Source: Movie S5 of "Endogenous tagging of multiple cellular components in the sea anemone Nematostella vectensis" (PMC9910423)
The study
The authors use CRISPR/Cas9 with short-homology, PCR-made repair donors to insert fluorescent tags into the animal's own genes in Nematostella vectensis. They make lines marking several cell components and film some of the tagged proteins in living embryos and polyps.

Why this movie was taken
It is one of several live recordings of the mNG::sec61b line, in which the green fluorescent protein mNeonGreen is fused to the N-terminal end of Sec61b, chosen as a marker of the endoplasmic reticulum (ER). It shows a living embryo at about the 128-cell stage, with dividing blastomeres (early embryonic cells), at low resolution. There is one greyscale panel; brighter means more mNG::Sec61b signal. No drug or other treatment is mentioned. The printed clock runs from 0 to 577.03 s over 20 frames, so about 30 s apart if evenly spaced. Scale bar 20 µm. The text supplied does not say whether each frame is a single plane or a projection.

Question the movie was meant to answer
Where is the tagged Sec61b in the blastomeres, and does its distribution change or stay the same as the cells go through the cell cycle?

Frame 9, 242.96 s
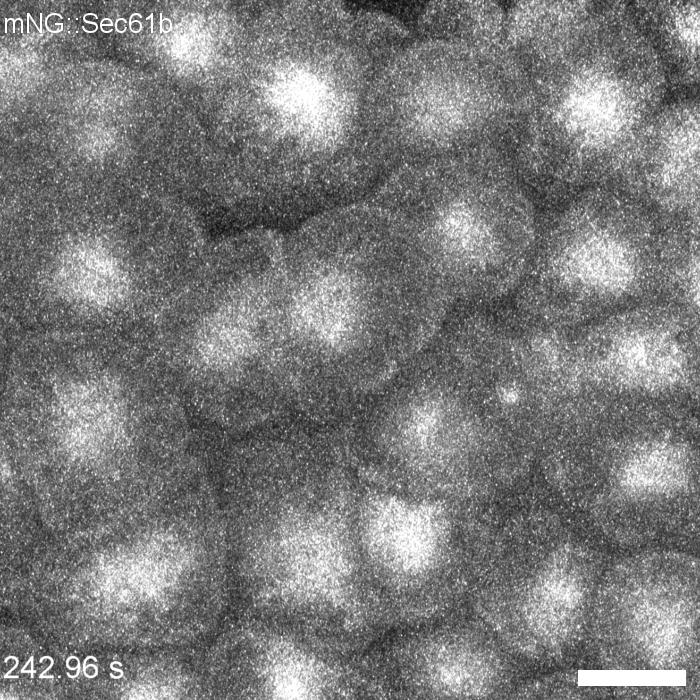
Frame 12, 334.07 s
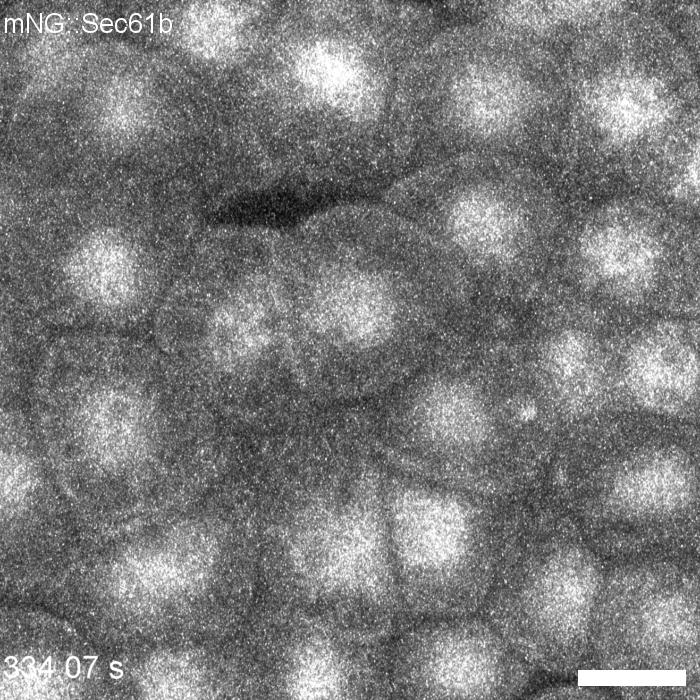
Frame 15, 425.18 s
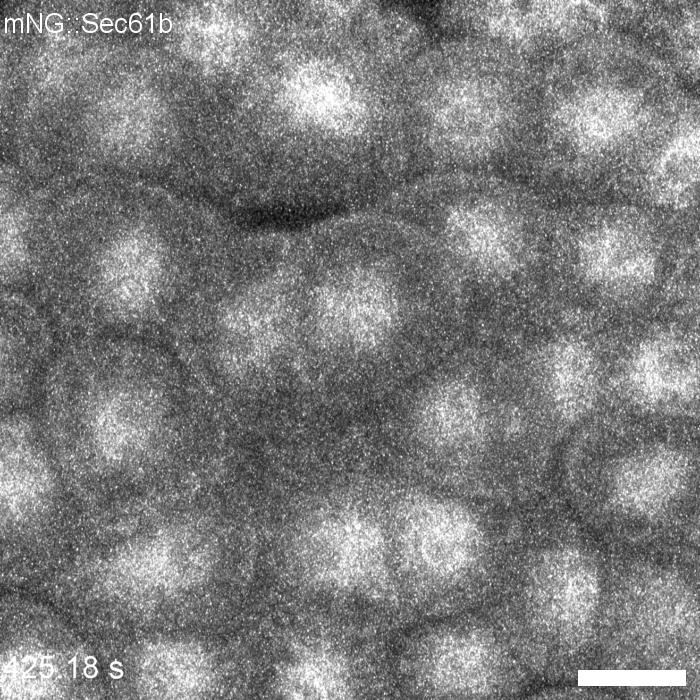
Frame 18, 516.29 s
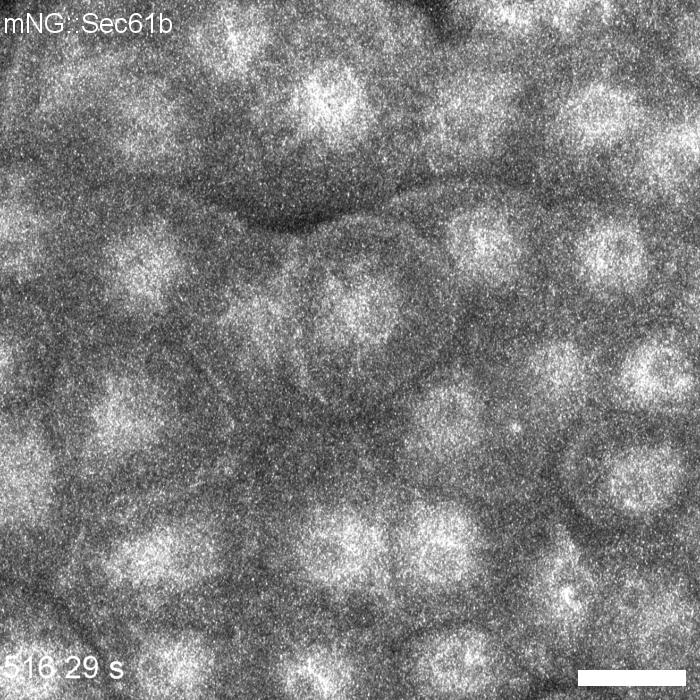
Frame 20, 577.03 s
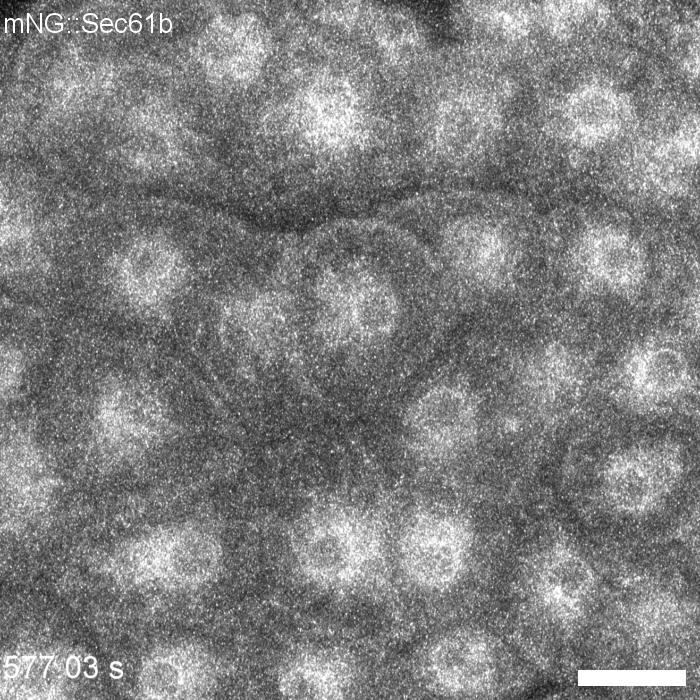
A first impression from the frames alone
ER shells are lopsided: the pale centre faces the sister cell and dense ER caps the far side. In frames 19-20 the pale, probably nuclear, centres sit off the middle of the Sec61b mass toward the sister. The lower-left band is the clearest case, with a ring at its sister-facing end and dense ER beyond it. Established knowledge: chromosomes arrive on the inner side of each pole and mitotic ER gathers at poles. Inference: a pool of ER stays at the old pole/centrosome after mitotic exit, leaving each daughter with an ER polarity inherited from the spindle. A consistent direction across cells is hard to get from random focal depth. What could be new is how long this polarity lasts and whether it biases the next spindle.

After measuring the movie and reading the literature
New nuclei sit on the sister-facing side
In all eight sister-cell pairs followed in one sea anemone embryo, the ER marker dims on the side facing the sister as a pale hole, probably the new nucleus, opens there after division.

No test here can show the cause: the movie has one ER marker, no DNA or centrosome label, and ends before the next division. What can be tested is direction.

As these blastomeres finish dividing, each bright ER mass develops a pale hole, probably the re-forming nucleus. In 8 of 8 assigned sister pairs (16 of 16 masses) the sister-facing side of the mass is dimmer than the far side in frames 18-20, by 19-23 grey levels on average (pair sign-flip p=0.0039). Two masses are marginal in frame 20. The six pairs with the clearest shared outline or furrow give 12 of 12. Toward the nearest non-sister the sign is reversed, and across the axis the difference is near zero. An automatic hole finder agrees in frame 20, with 14 of 16 holes within 60 degrees of the sister, but is weaker in frames 16-19 (7-13 of 16). Two neighbours that I did not pair, U1 and U2, would be a counterexample if they were sisters.

The first reader's direction is right, but the two masses at the straight border belong to different divisions. The left one's sister is the lower-left band, and its hole points there.

The interpretation is only partly supported. The asymmetry is absent by pair test at frame 12, present at frame 14 and grows as holes open. It is slightly reversed at frames 7-8, and only hinted at in frame 1. Between frames 12 and 20 inner signal falls from 66 to 31 and outer signal from 71 to 55. Thus a hole opens on one side; a cap does not build up. The simplest inference is that the ER mass stays centred near the old spindle pole while the nucleus re-forms on its midzone side. Displacement by cell shape or yolk is not excluded. The offset does not shrink before the movie ends, so its duration and any effect on the next spindle are unknown.

The nearest opened paper films telophase nuclei migrating to centrosomes in medaka blastomeres; others show ER at poles or moving with asters. What is left as new is the counted ER offset in one Nematostella embryo. The source paper says only that Sec61b surrounds the nuclear envelope and is dynamic in the cell cycle; Figs 1 and 2 and the appendix passages read do not show the offset. No other movie of the paper could repeat the test. My open-access searches found no cnidarian report.

This is a consistent but expected result, from one embryo.

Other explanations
1) Lasting pole-retained ER polarity inherited from the spindle (the reader's idea), about 10%. For: the asymmetry grows through frame 20 (from frame 13 or 14 on, 180-210 s) with no shrinking offset, and frame 1 hints at outer excess (p 0.076-0.094). Against: no outer excess in frames 4-10, a slight reverse in frames 7-8, and outer signal falls as the hole opens. Inheritance and effect on the next spindle are untested.
2) Nucleus near the cell centre, or displaced by cell shape or yolk, about 10%. Not excluded: I could not segment whole cells. It overlaps with the best explanation if the aster sits outward.
3) Focus, tilt or shading, about 3%. For: plane or projection is not stated. Against: holes in a pair point in opposite directions, the field-mean vector is about zero and the perpendicular dipole near zero.
4) Pull by bright neighbours or sister misassignment, about 2%. Against: the six clear pairs alone give 12/12, the non-sister direction gives the opposite sign, and watershed-limited centroids agree. For: U1/U2, if sisters, go against.

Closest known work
Nearest opened: PMC10834446, medaka cleavage. Same: after segregation, centrosomes are in the cytoplasm and telophase chromosomes or nuclei migrate to them. Differs: fish, microtubule and chromosome labels, no ER offset in the passages read. Left as new: the matching ER-hole direction, counted in 8/8 pairs of one Nematostella embryo.
PMC7759381 (opened), Xenopus extract: ER co-moves outward with post-anaphase asters; no nuclear offset in passages read.
PMC4331435 (opened), Drosophila syncytium: ER at poles in metaphase/anaphase, around daughter nuclei and at the midbody in telophase; no outward cap in passages read.
PMC13337110 (opened), HeLa and C. elegans: pericentrosomal ER, which declines after anaphase onset; concerns symmetry between daughters.
PMC6713755 (opened), Drosophila spermatocytes: ER focused on astral microtubules.
Abstracts only: PMC10690056, PMC9671068, PMC5640700.

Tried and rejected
The reader's straight-border and central 'pairs' were rejected as sisters. The circular-window centroid was replaced by a watershed one because bright neighbours pull it. The hole detector mislocates several weak holes, so the picker-free dipole is the main test. I first dropped P8a as an edge cell; restoring it did not change the result (16/16). Treating 16 masses as independent overstated significance, so pairs are used (p=0.0039). Accumulation of an outer cap was rejected. S2 gave no sister axis and S6 no pole landmark. A check returned its picture but not its numbers, which were recomputed in a check. U1 and U2 were left unpaired because a border separates them in frame 1.

